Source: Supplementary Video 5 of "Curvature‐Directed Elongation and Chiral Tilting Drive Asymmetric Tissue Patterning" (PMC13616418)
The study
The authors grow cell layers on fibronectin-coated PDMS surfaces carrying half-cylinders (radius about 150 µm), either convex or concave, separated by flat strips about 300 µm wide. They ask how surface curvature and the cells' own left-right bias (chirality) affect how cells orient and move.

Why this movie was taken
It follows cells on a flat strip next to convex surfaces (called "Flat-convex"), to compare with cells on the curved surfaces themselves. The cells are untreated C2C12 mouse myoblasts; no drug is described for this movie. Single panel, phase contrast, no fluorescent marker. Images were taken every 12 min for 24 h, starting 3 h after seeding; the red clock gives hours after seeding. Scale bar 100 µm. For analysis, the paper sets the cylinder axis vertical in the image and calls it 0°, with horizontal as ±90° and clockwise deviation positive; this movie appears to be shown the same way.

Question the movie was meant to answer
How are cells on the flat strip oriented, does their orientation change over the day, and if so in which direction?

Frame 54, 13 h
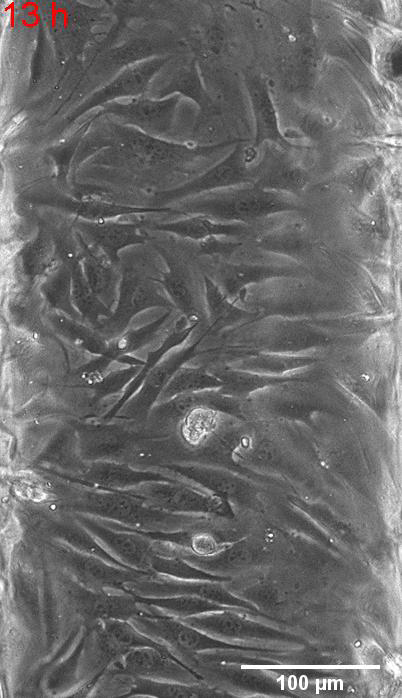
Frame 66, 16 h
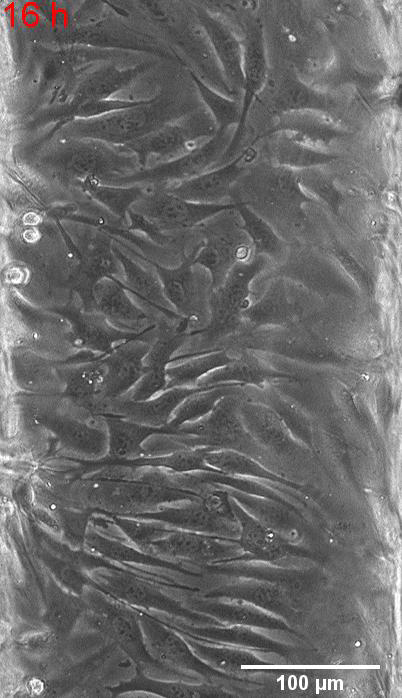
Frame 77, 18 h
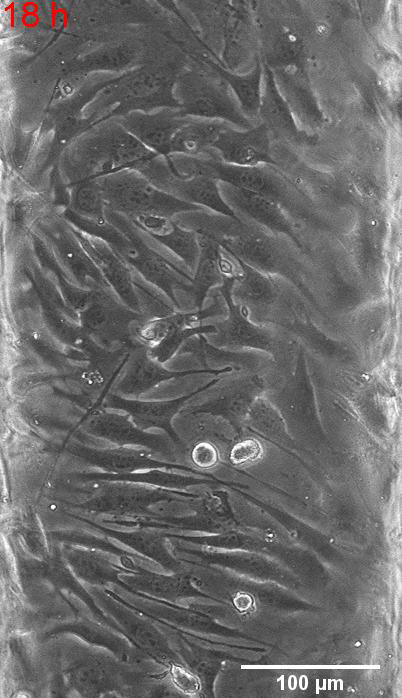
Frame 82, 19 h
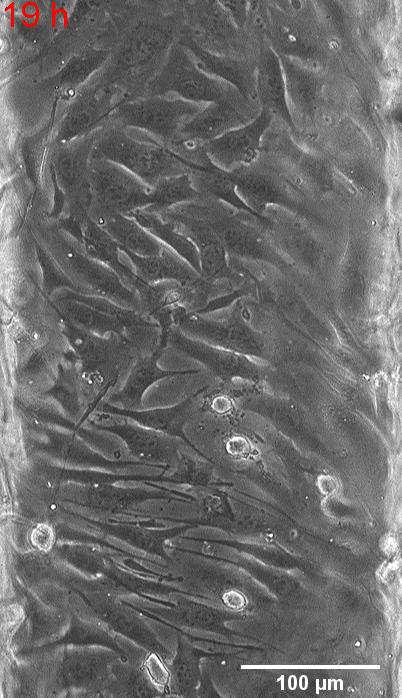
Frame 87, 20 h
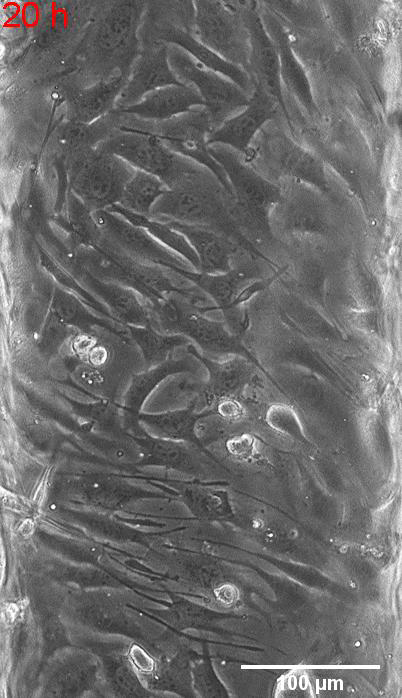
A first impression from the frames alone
Mean cell axis turns clockwise from transverse to about 56° anticlockwise of the cylinder axis, then stops. Cells that lay nearly across the strip at 13 h become oblique on the right by 16 h, in the middle by 18 h and in much of the upper strip by 20 h. My earlier measurements put the mean shift at about 24° clockwise, followed by a plateau to 27 h. A flat strip is expected to be the neutral control, so a one-sided turn that ends neither parallel nor transverse to the edges needs explaining. A chiral actin bias is one possibility. Growth of one chance domain, or anchoring at the right border, would look the same in a single strip.

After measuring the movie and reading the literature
Muscle precursor cells tilt clockwise on flat strips
In one movie, mouse muscle precursor cells lying across a flat strip between rounded ridges changed their average direction by about 25 degrees clockwise in half a day, which is the result the source paper reports and attributes to the cells' built-in handedness.

What could not be tested comes first. There is one Flat-convex movie, so the turn cannot be repeated, and its cause cannot be tested here. Among three related movies a clockwise change is resolved in one.

Within this strip the turn is clear. Myoblasts lay nearly across the strip, with a mean axis of -87° from the ridge axis at frame 49. They turned clockwise to -61° at frame 85 and -56° at frame 103. Between frames 49-58 and 83-92 the mean moved +25° [13,42], and 24 of 28 tiles turned clockwise. Test gratings were recovered, other filter sizes agree, and well-matched specks stayed still.

Several measurements narrow the first reader's wording. The axis does not simply stop: it drifts back 5° [1,9] late, and the left side falls back by about 30° or more in 4 of 7 rows. The right side was ahead of the middle in 7 of 7 rows, but ahead of the left in only 4 of 7. The right third was already oblique at frame 37.

The concave movie turns clockwise, +15° [2,30] in the matching window, though in only 9 of 14 tiles. The Flat-concave movie (-3° [-15,4]) and the convex central band (-7° [-20,7]) show no resolved turn in that window.

The paper reports this result. It says cells on both kinds of flat strip 'progressively tilted clockwise', and gives a negative 24 h bias over 39 Flat-convex images. I could not open main Figure 4. In Figure S7, NIH 3T3 cells mostly lean the other way on such strips; latrunculin-treated and aortic smooth muscle cells do so on average, with wide scatter. Figure S5 shows the bias in single cells on curved surfaces. Figure S8 does not fully match this movie: its right-edge cells at 6 h point nearly along the ridge.

Handed tilting from an axis set near the boundary is the best reading of the direction, at about 0.75, and rests mainly on the paper's replicates. The strip was not a neutral control here; the authors propose that it senses transition curvature. Handed tilt of C2C12 on flat patterns was known.

Handedness alone does not predict which side leads, since turning the strip half a circle swaps its edges and changes nothing else (inference). Local history is the simplest account of that order. Bulk flow explains about 1.5° of the turn, but the method cannot see cells turning in place, so turning and replacement remain unseparated.

Verdict: observation confirmed for one strip, mechanism untested here, little new.

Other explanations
1. One chance domain grew, no handed bias. For: one strip, within which tiles are not independent; partial return of the left rows; 1 of 3 related movies resolved. Against: same sign over 39 images in the paper. About 0.12 for the sign. For the order of right and middle it is the simplest reading.

2. Border anchoring spreading inward, without handedness. For: right ahead of middle in 7 of 7 rows; early right-edge bias at 3 h in Fig S8. Against: right ahead of left in only 4 of 7 rows, and an achiral border chooses no sign. About 0.1 as a sufficient cause; compatible with handedness as a route, as the paper proposes.

3. Coherent flow of the sheet. Against: optical flow gives +1.5° line-element rotation and +0.6° vorticity over frames 54-87, against about 20-25° measured; imposed global rotations were recovered. Limit: imposed in-place turning was read as zero, so turning and replacement of cells are not separated. About 0.03.

4. Stage rotation, drift or display artefact: matched specks static. Below 0.01.

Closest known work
Nearest: PMC13616418 (source, opened), the same experiment and the same clockwise turn. Left as new: only the finer time course and local order in a single strip.

PMC6190404 (opened, passages): C2C12 on flat 200 µm adhesive stripes take a one-sided tilt to the stripe edge on rigid substrate, reduced on PDMS and by cytochalasin D. Same: handed tilt relative to an edge on a flat strip. Differs: adhesive edges, reference axis along the stripe, fixed 12 h time point. Its weak tilt on flat PDMS is a point in favour of a curvature cue here (inference).

PMC12677580 (opened, passages): C2C12 on 600 x 300 µm rectangles, clockwise, mean -8.52° in its convention, n = 338. Differs: static, from the long axis, no curvature.

PMC8505749 (abstract opening only): airway smooth muscle on concave and convex tubes.
PMC9922260, PMC10942803 (abstract openings only): actin and organelle asymmetry behind cell handedness.

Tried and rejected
My earlier claim that the clockwise sense appears in 2 of 3 other movies: with row-bootstrap intervals it is 1 of 3. My earlier claim of a right-to-left front and of a plateau held by opposing middle and left trends: tile counts do not support it cleanly (clockwise late tiles by column 4, 6, 3, 1 of 7). Optical flow to separate turning from replacement: blind to in-place turning. Scoring individual cells by eye: shapes change too much between three-frame steps. Main figures: not available. Nuclear-tracking movies S3 and S4 not opened; they show curved surfaces only.

